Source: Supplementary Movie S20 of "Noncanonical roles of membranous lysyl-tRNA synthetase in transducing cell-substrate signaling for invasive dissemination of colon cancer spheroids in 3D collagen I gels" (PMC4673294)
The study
The authors embed spheroids of human colon cancer cells in 3D collagen I gels (2 mg/ml) and film them, to test what lysyl-tRNA synthetase (KRS) and adhesion signalling proteins do in the behaviour of the cells.

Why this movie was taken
It belongs to a set testing focal adhesion kinase (FAK). The cells are HCT116 clone shKRS2-1, in which KRS is lowered by shRNA. Before embedding they were given an adenovirus carrying HA-tagged FAK: the N-terminally deleted, active form if this is S20, or wild-type FAK if it is S21. Filming began about 3 h after embedding. One grey panel; no fluorescent marker is described. The printed clock runs from 00:06 to 001:05:59, apparently days:hours:minutes, so about 30 h. The stated frame interval is unclear ("every minute for 30 min"). Scale bar 40 µm.

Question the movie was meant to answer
When FAK is added to cells with lowered KRS, do the cells stay in the spheroid or move out into the gel?

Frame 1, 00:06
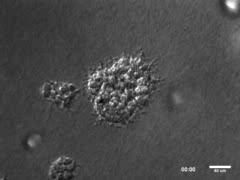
HCT116 colon cancer cells hold together here as a compact spheroid about 120 µm across, with two smaller clusters nearby, all embedded in collagen I. In such epithelial cancer cells, cadherin junctions normally bind neighbours together, while integrins at the outer surface grip collagen. Integrin engagement activates FAK, which with Src and paxillin turns adhesions over and links them to actomyosin, so an edge cell can pull itself into the gel. Invasion depends on the balance between these two kinds of adhesion.

KRS, besides charging tRNA with lysine, has been reported to support this adhesion signalling, and here it is lowered by shRNA. The added FAK, probably the form lacking its autoinhibitory N-terminal domain, tests whether restoring signalling downstream is enough to release the cells. Nothing in the image reports FAK level or activity; contrast comes from refraction alone.

At the start, about 3 h after embedding, the cells are still cohesive: tightly packed, rounded bodies fill the spheroid, and no cell has clearly left it. Yet its edge already bristles with fine spikes, and the neighbouring cluster sends a pointed process toward it. These are probably actin-based protrusions probing collagen, though some could be pulled fibres. The cells are touching the matrix, but have not committed to invading it.

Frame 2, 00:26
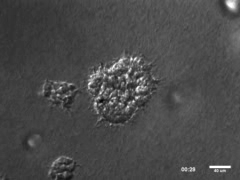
The edge cells are remodelling their contacts with the collagen while the spheroid stays together. Over about 30 minutes, the spikes along the upper margin change position and length, and some of the long ones at the upper right shorten or disappear. At the lower left margin, a scatter of fine spikes gives way to a clearer, broad-based pointed process. This turnover suggests living, actin-driven protrusions rather than passive collagen fibres for many of the spikes, but bodies deeper in the gel also change their blur in this interval, so a focus shift has probably hidden or revealed some of them.

The neighbouring cluster keeps its process toward the spheroid but loses fine extensions beneath it and draws in slightly at its far side. Probably most protrusions retract before their integrin adhesions mature, while a few hold and bear actomyosin tension. Cells inside the spheroid also shift subtly against one another, yet none leaves it, so active probing has not become invasion, and this says little yet about the added FAK.

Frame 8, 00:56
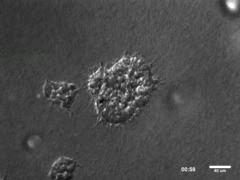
The edge cells keep turning over their protrusions, but some contacts now last, and the cells seem to be loading them with tension. Over about 30 minutes, two stretches of the upper-left margin change from bumpy to smoother and straighter, with a sharper notch between them. This is what actomyosin contracting along the edge, between anchored points, would produce, though actin and myosin are not labelled here. The pointed contact on the right side persists, while the broad process at the lower left breaks into thinner spikes and new fine ones appear along the bottom.

The neighbouring cluster holds its process toward the spheroid, sharpens its far upper corner and sends a thin extension downward from its lower edge. Faint streaks running outward from the spheroid's right side could be collagen fibres pulled into line.

Cells inside the spheroid continue to rearrange, yet the spheroid does not spread and no cell leaves. Cell–cell adhesion therefore still outweighs traction on the matrix.

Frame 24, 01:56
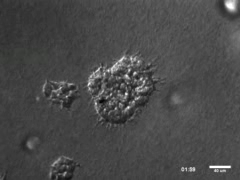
The spheroid is still probing the collagen rather than invading it, and its protrusions are becoming unevenly distributed. Over this hour, edge cells at the upper right extend longer, clearer spikes, and the lower margin fans out several short ones. The right-side contact persists, but its broad base thins into separate spikes. The upper-left edge stays straight between its points, consistent with sustained cortical tension there.

The neighbouring cluster does the opposite: its process toward the spheroid draws back to a blunter edge in the first half hour, and its downward extension largely disappears in the second. The earlier suggestion that this process was a lasting contact therefore needs correcting. Its adhesions probably failed to mature or were disassembled; FAK can promote such turnover, but nothing here shows that the added FAK caused it.

Cells inside the spheroid keep rearranging, so their junctions hold yet remain flexible. No cell leaves and the spheroid barely changes size, so traction still does not overcome cohesion.

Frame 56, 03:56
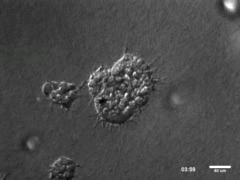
The neighbouring cluster now makes its strongest reach toward the spheroid. Between about 02:29 and 02:59 a thin process appears across the gap, and it is still there an hour later, somewhat more distinct. Its wider base lies on the cluster, so it probably grew from there, though the spheroid could contribute. Earlier attempts here retracted; this one may last because its tip found a hold on collagen, perhaps along fibres aligned by pulling from both sides, or touched a spheroid cell. Contact itself cannot be confirmed in one plane. Below its base the cluster's edge becomes a smooth inward curve, as expected when actomyosin pulls between anchored points.

At the cluster's far side, one cell looks rounder and more sharply outlined. It may be loosening its adhesions or preparing to divide; no division is seen.

The spheroid's top cell also extends a long spike by 02:59 and keeps it, while the right-side and lower spikes persist. Protrusions are thus lasting longer, but no cell body has followed one out, and the spheroid remains cohesive.

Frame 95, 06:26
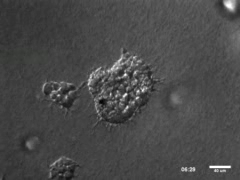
The spheroid's top cell is turning its thin spike into a broader protrusion, the closest step to invasion so far. From about 05:00 the spike's base widens while its tip gains no ground and even draws in slightly, and by 06:29 it is a stout, blunt projection. The upper-left margin now slopes straight into it. Cytoplasm is probably filling a process already anchored to collagen, with actomyosin tensing the edge behind it. FAK-dependent adhesion signalling could help, but this movie cannot isolate its effect.

The process between cluster and spheroid also persists, becoming straighter and more continuous, which suggests a load-bearing link, although contact remains unproven. The cluster extends thin spikes from its lower corner. Its rounded far cell has not visibly divided in two and a half hours, which makes the earlier idea of imminent division less likely.

Meanwhile, many upper-right spikes shorten or fade, while the right-side and lower-left ones remain. Protrusion is thus concentrating at fewer sites, yet no cell has detached.

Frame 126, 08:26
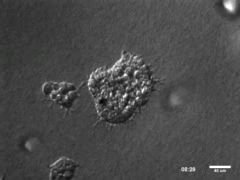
The spheroid's leading attempt at invasion is stalling. Its stout top projection holds for much of these two hours, then ends about 2–4 µm shorter and blunter, while a rounded cell outline becomes clear at its base. The top cell has probably lost or weakened its outer grip on collagen, so cortical tension and its junctions draw the process back. The earlier reading of this projection as a step toward invasion therefore looks premature.

Other contacts endure. The link between cluster and spheroid stays in place, as do the right-side and lower-left spikes, suggesting stable anchorage rather than forward movement. The separate lower cluster tightens its upper edge into smooth arcs between pointed corners, consistent with actomyosin pulling between adhesions.

The neighbouring cluster's far cell remains rounded and undivided after about four and a half hours, too long for ordinary mitosis. No cell has left the spheroid: adhesion to collagen persists, but cohesion still wins.

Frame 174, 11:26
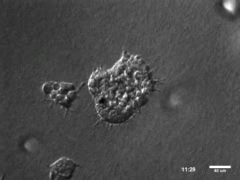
The spheroid has settled into a tense but nearly stationary hold on the collagen. Over three hours its outline hardly spreads and no cell leaves, while the right-side and lower-left spikes persist. Long-lived adhesions are therefore not enough for invasion: the edge cells can grip the matrix, but probably cannot generate enough traction, open the collagen or loosen their junctions.

The top cell partly regains its projection. Its blunt end becomes a narrower point by about 11:00, with the tensed upper-left edge running into it, so the earlier stall was not a final retraction. The upper-left shoulder also raises a clearer row of fine spikes, showing that probing continues.

The neighbouring cluster's process thickens but appears to end just short of the spheroid, making anchorage in collagen likelier than a cell–cell bridge. Two cells at its far side now have sharp, round outlines; neither divides, so swelling, vacuoles or weakened adhesion are possible. The lower cluster draws in its lower right margin, probably by contraction.

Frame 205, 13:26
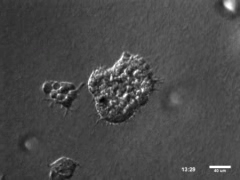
The spheroid remains locked in the same balance: its edge cells grip the collagen, but over these two hours none moves out and the outline barely changes. What changes is the reach of some protrusions. The fine spikes along the bottom shorten to stubs and the lower-left process becomes shorter and fainter, so actin disassembly or retraction is probably outpacing extension there. The top cell's point becomes blunter, mostly in the last half hour, and a rounded outline shows again at its base. Its recovery was therefore another cycle of extension and withdrawal, not progress toward invasion.

Anchorage is not lost everywhere. The right-side spikes persist, and the neighbouring cluster keeps its process straight and still short of the spheroid, consistent with a tip held in collagen under tension. From its lower far edge, the cluster also holds a thin process reaching roughly 10 µm into the gel away from the spheroid, faint for some hours and now distinct, so it is probing on both sides. The cluster's rounded far bodies remain undivided more than nine hours after the first appeared, which favours swelling or vacuoles over mitosis. Any added FAK activity has not visibly released cells so far.

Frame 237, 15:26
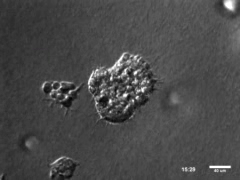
The spheroid is now reshaping itself from within rather than moving into the gel. Its lower end draws into a rounder, smoother lobe, and a shallow notch forms where the lobe meets the right flank. Just inside that margin, cells line up into an elongated ridge, clearest from about 15:00. Cells there are probably sliding past one another while cortical actomyosin tightens their shared edge, which requires junctions that hold yet can remodel. A dark hollow near the lower left margin also becomes broader and rounder, its dark area growing by about half; it could be a swelling vacuole, a small lumen or a dying cell, and refraction alone cannot decide. Contrast rises across the whole spheroid over the same two hours, so a focus drift may exaggerate the hollow and the dark lower rim.

At the collagen boundary, the top cell rounds further, and the bottom spikes remain short stubs. The right-side spikes persist, as does the neighbouring cluster's process, still short of the spheroid, so some anchorage remains; the lower-left process is down to a faint remnant. The cluster's round bodies are unchanged. No cell leaves: contractility appears to be rounding the group more than pulling cells outward.

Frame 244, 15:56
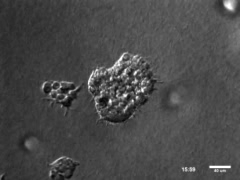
The spheroid holds still in this half hour: its edge cells gain and lose almost nothing, so its grip on the collagen is steady and no cell body moves outward. The lower-left process, earlier one of the more durable anchors, is now a short stub bent into a small hook. Its tip has probably lost grip on collagen, so tension no longer keeps it straight. That change came before this interval: the video redraws its picture while the clock still reads 15:29, and the hook is already there. The same redrawing brings out one distinct spike on the right side and short stubs along the lower margin, so these should not be read as new actin growth.

The rounded lower lobe and the ridge inside it persist, so that rearrangement has held. The dark hollow neither grows nor collapses; uneven material inside it was also already present at 15:29, making a simple clear vacuole somewhat less likely. The neighbouring cluster's process still ends short of the spheroid.

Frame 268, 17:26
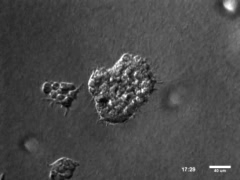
The spheroid still does not invade; the clearest change is inside it, where the dark hollow is closing from its lower side. Over about 90 minutes its round profile flattens to a smaller patch along the upper rim, and granular, cell-like texture takes over the rest. Neighbouring cells are probably pressing into the space, or a dying cell is breaking down, though overall contrast also falls, so a slow focus drift could contribute. This gradual, one-sided loss makes a stable lumen or steadily swelling vacuole less likely.

At the collagen boundary, the hooked lower-left stub grows fainter but hardly shortens, so its slackened tip has neither been drawn fully back nor regained tension. The neighbouring cluster's process becomes thinner and ends 2–3 µm shorter, so its hold on the collagen is probably weakening. The right-side spikes and the rounded lower lobe also persist. No cell body follows any protrusion outward, so cohesion continues to outweigh traction, whatever FAK activity the virus has added.

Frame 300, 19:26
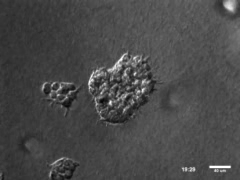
The edge cells at the top and upper right of the spheroid are probing the collagen again. The top cell, rounded at the start, tapers to a point with a thin spike by about 18:29, and the upper-right margin then raises several longer, clearer spikes by 19:29; one of them extends by roughly 10 µm over the two hours. Renewed actin assembly probably drives this, because that extension is gradual, but the out-of-focus bodies in the gel change at about the same time as the top cell's point appears, so a focus shift may reveal some spikes. If real, that point begins another of the cell's extension cycles, and no cell body has followed it.

Inside, the ridge along the lower right margin loses its continuous outline, mainly in the last hour, suggesting that the aligned cells are exchanging positions again. The dark hollow shrinks only slightly, so its closure has slowed.

The right-side spikes hold, but the neighbouring cluster's process draws back by about 5 µm, mostly between 18:00 and 19:00. Its tip, already thinning, has probably lost its outer hold on collagen. Nearly 16 hours after the neighbouring cluster's first far body rounded up, it remains undivided. The spheroid stays cohesive: renewed probing has not become invasion.

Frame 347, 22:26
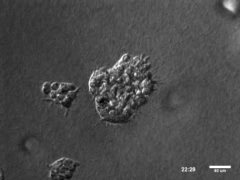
The spheroid is tightening into lobes while still refusing to invade. Along its left flank, the notch between the upper lobe and the lower one deepens, mostly in the last hour, and the lower margin flattens between sharper corners. Cortical actomyosin is probably pulling on these edges between anchored points, while junctions keep the lobes joined.

The top cell loses its point within the first 90 minutes or so and stays rounded, completing another extension and withdrawal. The cells at the upper right behave differently: a second finger-like protrusion there lengthens by about 3 µm by 20:00, and then it and its neighbour keep their length, so these protrusions probably found a lasting hold. A thin process is also visible again at the lower-left corner from about 21:00, and the right-side spikes remain, though none of these draws a cell body outward.

The dark hollow has stopped closing and now lies within a rounder outline, so the earlier idea that neighbouring cells were filling it looks less likely; a vacuolated or dying cell fits better, although refraction cannot settle this. The neighbouring cluster keeps its round bodies, while its process toward the spheroid draws in a little more. About 22 hours into filming, cohesion still holds despite the added FAK.

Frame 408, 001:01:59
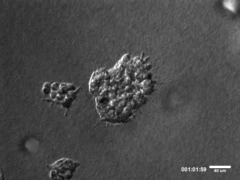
The spheroid is holding its lobed shape under tension while its cells keep exchanging places inside, and after about 26 hours none has entered the gel. The left notch and flattened lower margin persist, so cortical tension and cell–cell junctions probably remain in balance. In the lower lobe, a rounded cell outline seen through much of the interval gives way to more elongated, slanted profiles in the last half hour. This probably reflects neighbours sliding past one another, though cells moving through the focal plane would look similar.

The top cell briefly tapers to a point around 24–25 hours, then rounds again, repeating its cycle of extension and withdrawal. At the upper right, both finger-like protrusions keep the length they reached earlier, one becoming more sharply outlined, and their cell bodies stay in place. The lower-left, right-side and neighbouring-cluster processes also hold, showing that anchorage can last without invasion. The dark hollow keeps its position and granular lower side, neither closing nor swelling.

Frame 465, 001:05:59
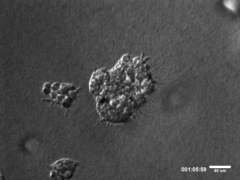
After about 30 hours, the spheroid is still gripping and probing the collagen without releasing a cell into it. The two finger-like protrusions at the upper right keep their length, one of them more clearly outlined by about 28 hours, and their cell bodies stay behind. The top cell remains rounded with a sharper outline, and the right-side and lower-left spikes keep their holds.

Inside, the slanted profiles in the lower lobe break up into finer, granular texture, while a groove sets the upper-left lobe apart more clearly. Cells are probably still changing places as cortical tension shapes the lobes; late cell stress or a focal shift could also add granularity. The dark hollow flattens into a smaller patch, so its closure was not finished when it paused. In the neighbouring cluster, the lower corner cell rounds up, probably as its adhesions weaken, while its remaining processes, the short one toward the spheroid and the one on its far side, hold.

Added FAK, if expressed, was therefore not enough to release these cells within the filmed period. One spheroid without a control cannot show whether it increased their probing.

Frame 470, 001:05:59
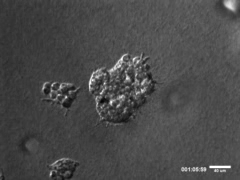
The spheroid and its neighbouring clusters show no biological change here: the clock stays at 001:05:59, so the film is most likely holding its last recorded image. The stillness of the finger-like protrusions at the upper right, the rounded top cell and the dark hollow therefore says nothing about whether those contacts have stabilised or the cells have stopped moving.

The final state remains the one already described: the cells stay joined as a lobed spheroid that grips collagen through a few processes, with no cell body in the gel around it. For these cells with lowered KRS, the movie's answer is that they stayed in the spheroid for about 30 hours after receiving the FAK virus. Whether FAK was expressed and active, or would have released cells later, cannot be judged from this image.

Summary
HCT116 cells stay together through cell–cell junctions, while integrin adhesions let edge cells grip collagen; FAK signalling helps adhesions turn over and pull. The cells invade only if traction overcomes cohesion, and here it never visibly did. At the start the spheroid bristled with fine spikes around much of its edge. By 03:59 these were concentrating at fewer sites, and the upper-left margin had straightened, probably under actomyosin tension. The top cell built a stout projection by 06:29, but it blunted by 08:29 and then cycled between extension and withdrawal. From about 15:00 the spheroid reshaped from within: its lower end rounded, cells rearranged, and its left notch deepened by 22:29. Two finger-like protrusions grew at the upper right between about 17:00 and 21:00 and then held their length, yet their cell bodies stayed behind. The neighbouring cluster reached toward the spheroid around 03:00; its process held for some 13 hours, then drew back by about 10 µm, mostly between 17:00 and 19:00, so its anchorage was long-lived but not permanent. By 001:05:59 the spheroid was lobed and cohesive.

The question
The cells stayed in the spheroid. The spheroid's area in the imaged plane changed by only a few per cent, slightly downward, and no cell body lies free in the surrounding gel; the protrusions at 03:59, 19:29 and 001:05:59 remain attached to cells that stay put. Other movies of the set, identified only by file order, put this in context. A spheroid that should be parental cells with control virus spread to about two and a half times its area over the same 30 hours and had cells moving out from about 20 hours, so the assay can show release. Spheroids that should be low-KRS cells with control virus or with wild-type FAK stayed closed like this one. The added FAK therefore did not visibly restore the parental behaviour here. The movie does not show whether FAK was expressed or active, or whether it was the truncated or wild-type form. FAK may be insufficient when KRS is low, or too little may have been active. If the file order is right, parental cells given the R454 form of FAK, kinase-dead in other work (PMC5311912), also dispersed; that would suggest FAK activity is not the only limit, but one movie per condition cannot settle it.

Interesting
1. The neighbouring cluster changed form without dispersing: one rounded body at 03:59 became several by 13:29, and most of its cells looked rounded by the end. A small cluster in the probable parental control also broke into rounded bodies, so this need not come from lowered KRS; small cluster size, virus or culture stress could cause it. I am confident of the rounding, not the cause. Membrane, E-cadherin and cell-death dyes, with virus and shRNA controls, would test it.

2. The spheroid showed no growth and no obvious division in about 30 hours, a period in which HCT116 cells in culture usually divide, while the probable parental spheroid widened greatly. Lower KRS might limit translation and proliferation, but that widening could also be flattening and migration, and collagen confinement or hidden divisions remain possible. My confidence is low to moderate; a histone reporter, EdU and KRS rescue would test it.

3. A dark hollow visible from the start kept its place while cells around it rearranged; its dark area grew by about half between 13:29 and 15:29 and shrank again by about 19:30. It could be a vacuole, lumen or dying cell, and overall contrast rose and fell with it, so focus may exaggerate the change. I am fairly sure it persisted, but not of its identity; confocal imaging with actin, polarity and caspase markers would distinguish these.

